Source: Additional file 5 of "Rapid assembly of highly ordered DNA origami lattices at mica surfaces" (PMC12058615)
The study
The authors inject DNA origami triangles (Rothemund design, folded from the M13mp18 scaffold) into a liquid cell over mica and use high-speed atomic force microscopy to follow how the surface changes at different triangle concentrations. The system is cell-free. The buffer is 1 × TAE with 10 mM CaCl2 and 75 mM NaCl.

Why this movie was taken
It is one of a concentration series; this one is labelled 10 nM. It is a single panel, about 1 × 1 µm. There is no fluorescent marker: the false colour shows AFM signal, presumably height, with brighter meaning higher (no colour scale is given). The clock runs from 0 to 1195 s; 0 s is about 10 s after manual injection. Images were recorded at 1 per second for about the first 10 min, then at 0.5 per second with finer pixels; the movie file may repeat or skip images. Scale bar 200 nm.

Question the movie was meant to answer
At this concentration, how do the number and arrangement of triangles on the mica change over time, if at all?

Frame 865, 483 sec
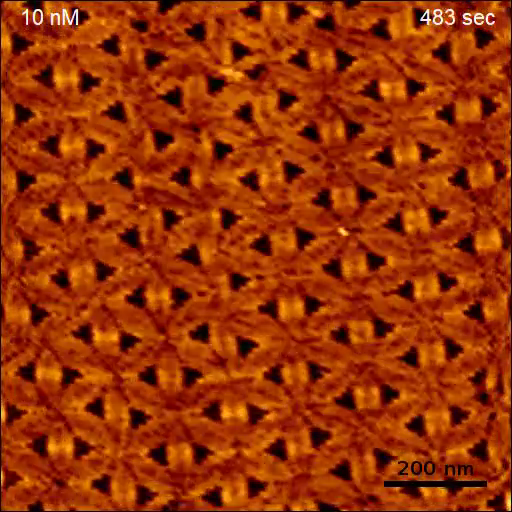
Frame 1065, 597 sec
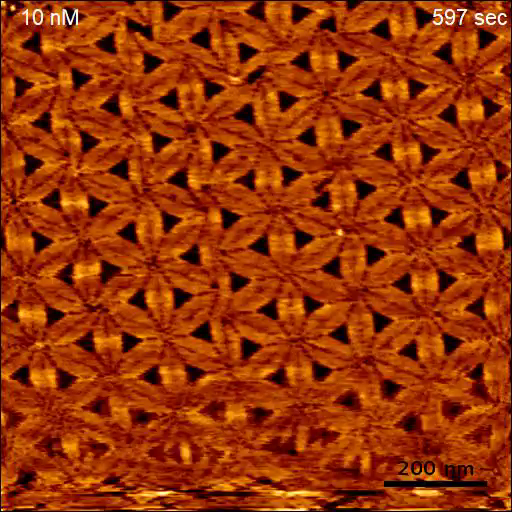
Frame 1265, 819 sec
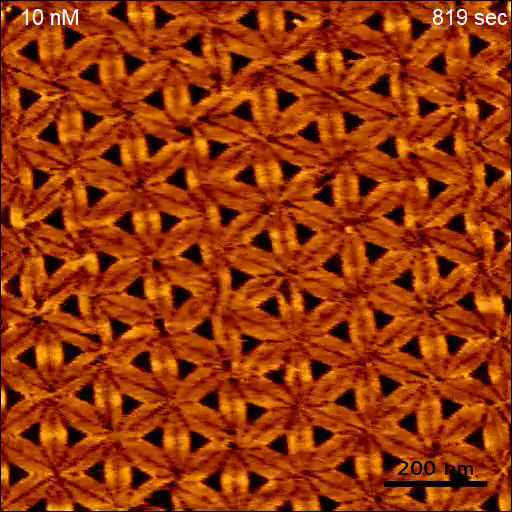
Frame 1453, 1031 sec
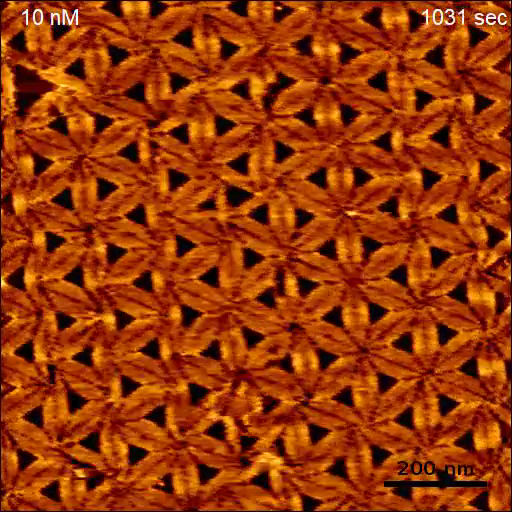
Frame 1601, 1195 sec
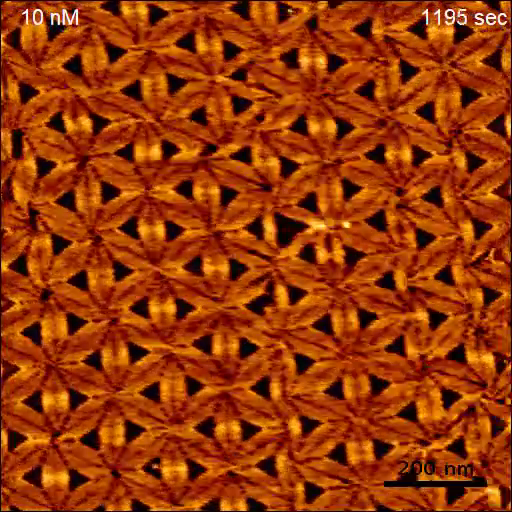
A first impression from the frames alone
Strips of the closed lattice slip by up to half a triangle side, then realign. Seen (measured in the notes): from about 800 s left-border pairs go out of register, reaching about 60% offset by more than 30 nm, while most central pairs stay matched; most left-hand pairs realign by 1071 s. Density stays nearly constant. Established geometry: columns of triangles bounded by straight edges can slide without losing area. Inference: slip is a nearly free mode that a packing-only model would allow, and return to six-fold nodes hints at a weak corner preference. The background does not anticipate reversible glide.

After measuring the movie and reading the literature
DNA triangle columns change spacing and slip
In one movie of a packed sheet of DNA triangles, columns of triangles abruptly change their spacing and fall out of line with their neighbours, and on one side they later line up again.

The closed lattice of DNA triangles is not static. It can be viewed as near-vertical columns with straight sides. I located each triangle's central hole, paired triangles facing across an edge, and measured how far each pair was out of line.

One test spoke against a simple cause. I first thought that each slip followed the loss of a triangle, because missing-triangle voids appear just before the right slip (frames 1255, 1258) and just before the left realignment (frames 1480-1483). Across the movie, however, only 6 of 22 changes in column spacing had a void in the same column in the preceding 14 s, against 5.9 expected from time-shifted controls; stricter sets gave the same answer. Single-triangle loss is therefore a possible cause in two events, not a shown rule.

The slip itself is real in this movie. About 0.31 of pairs on one edge family are >30 nm out, against 0.09 and about 0.15 on the others. The left third goes from about 0.2 to about 0.5 and back near 1065 s. It is not scanner distortion: the right column jumps while its neighbour on the same scan lines stays put.

Several details differ from the first description. The left was already slipped at 600-690 s and realigned near 705 s; the right slips at about 815 s and never recovers. Offset is often not uniform along a seam.

Columns also change spacing: the right from 127 to 141 nm beside a neighbour at 131 nm; one on the left from 138 to 132 nm and then 142 nm at realignment. Offset is greater where neighbouring spacings differ: 0.07 of pairs out in 11 bins with <3 nm mismatch, 0.50 in 18 bins with >=10 nm, partly a geometric link. The narrowed reading is a vernier misfit between columns. What changes the spacing is untested: loss, insertion, movement from outside the field, or the tip. Corner attraction is also untested.

All four other concentrations contain out-of-register pairs, but slip over time was not traced there. The paper mentions desorption-initiated rearrangement and line defects, and its three figures and S3-S4 do not plot slip. A review already reports line defects forming and healing in this lattice. This is a more detailed case of known behaviour.

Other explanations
(a) Density-conserving reversible glide of columns (the reader's reading), about 20%. For: straight seams; near-constant field count; slips not linked to voids above chance. Against: repeat within slipped strips changes by about 10%; offset varies and flips sign along a seam. Glide of a column with material moving beyond the field edge remains possible.

(b) Weak corner preference for six-fold nodes, about 10% as an added factor. For: left realigns twice. Against: right never returns; closest packing alone could do it. Not testable without altered corners or salt.

(c) Scanner distortion or drift, below 3%. Strip 6 stays while adjacent strip 7 jumps on the same scan lines; drift small.

(d) Tip-driven dragging or desorption, about 35% as a contributor, compatible with the others. For: in this movie the slipping edges lie near the slow scan axis; streaky voids occur. Against: other families dominate in other movies; the paper finds equal order with and without continuous scanning at 20 min. A scan-off control of slip does not exist.

(e) Segmentation error, below 5% for the two main events, plain by eye; higher for single small repeat changes.

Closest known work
Nearest: PMC9853508 (review, passages opened). It reports HS-AFM of a line defect forming and annealing in the hexagonal lattice of DNA origami triangles, needing concerted rearrangement of many neighbours, and hard-to-heal screw-like dislocations (Kielar et al. 2018, original not opened). Same: system, method, line defects that appear and heal. Left as new here: only the measured column repeat changes and their relation to offset between neighbouring columns.

PMC12058615 (source, opened): desorption-initiated rearrangement in general terms; no slip described.

PMC4560778 (passages opened): on lipid bilayers, defects in close-packed origami form, diffuse and fill, and excess units are expelled to match boundaries. Differs: bilayer, mainly cross-shaped tiles.

Abstracts only: PMC7300131 (driven interstitials in colloidal monolayers); PMC9268156, PMC8252642, PMC7496922.

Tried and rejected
Void-triggered slip as a general rule: rejected as unsupported. 6 of 22, 3 of 14 and 2 of 8 repeat changes had a same-strip void shortly before, no more than shifted controls (5.9, 3.6, 2.2).

Offsets relative to each frame's median hide uniform slip; replaced by an absolute reference from the other two families, calibrated on ordered frames. The other movies still use the median reference.

Automatic seam clustering merged seams in some frames (e.g. 1426); replaced by fixed tilt-corrected seams. Fixed strips can also mix holes as the lattice shifts, so some repeat changes may be assignment errors.

Jump detection gave 72 strip events mixed with noise (545 of 19,063 links moved >6 px in y, 391 in x).

Identity tracking kept only 19-20 of 105 holes by the end.

Whole-field count (SD 1-3) cannot resolve loss of one or two triangles; left-third count did not rise clearly with the slip (38.0 before, 36.0, 39.3, 36.8, 35.3 after).

Searches on hard-triangle packing and lattice dislocations found nothing closer.

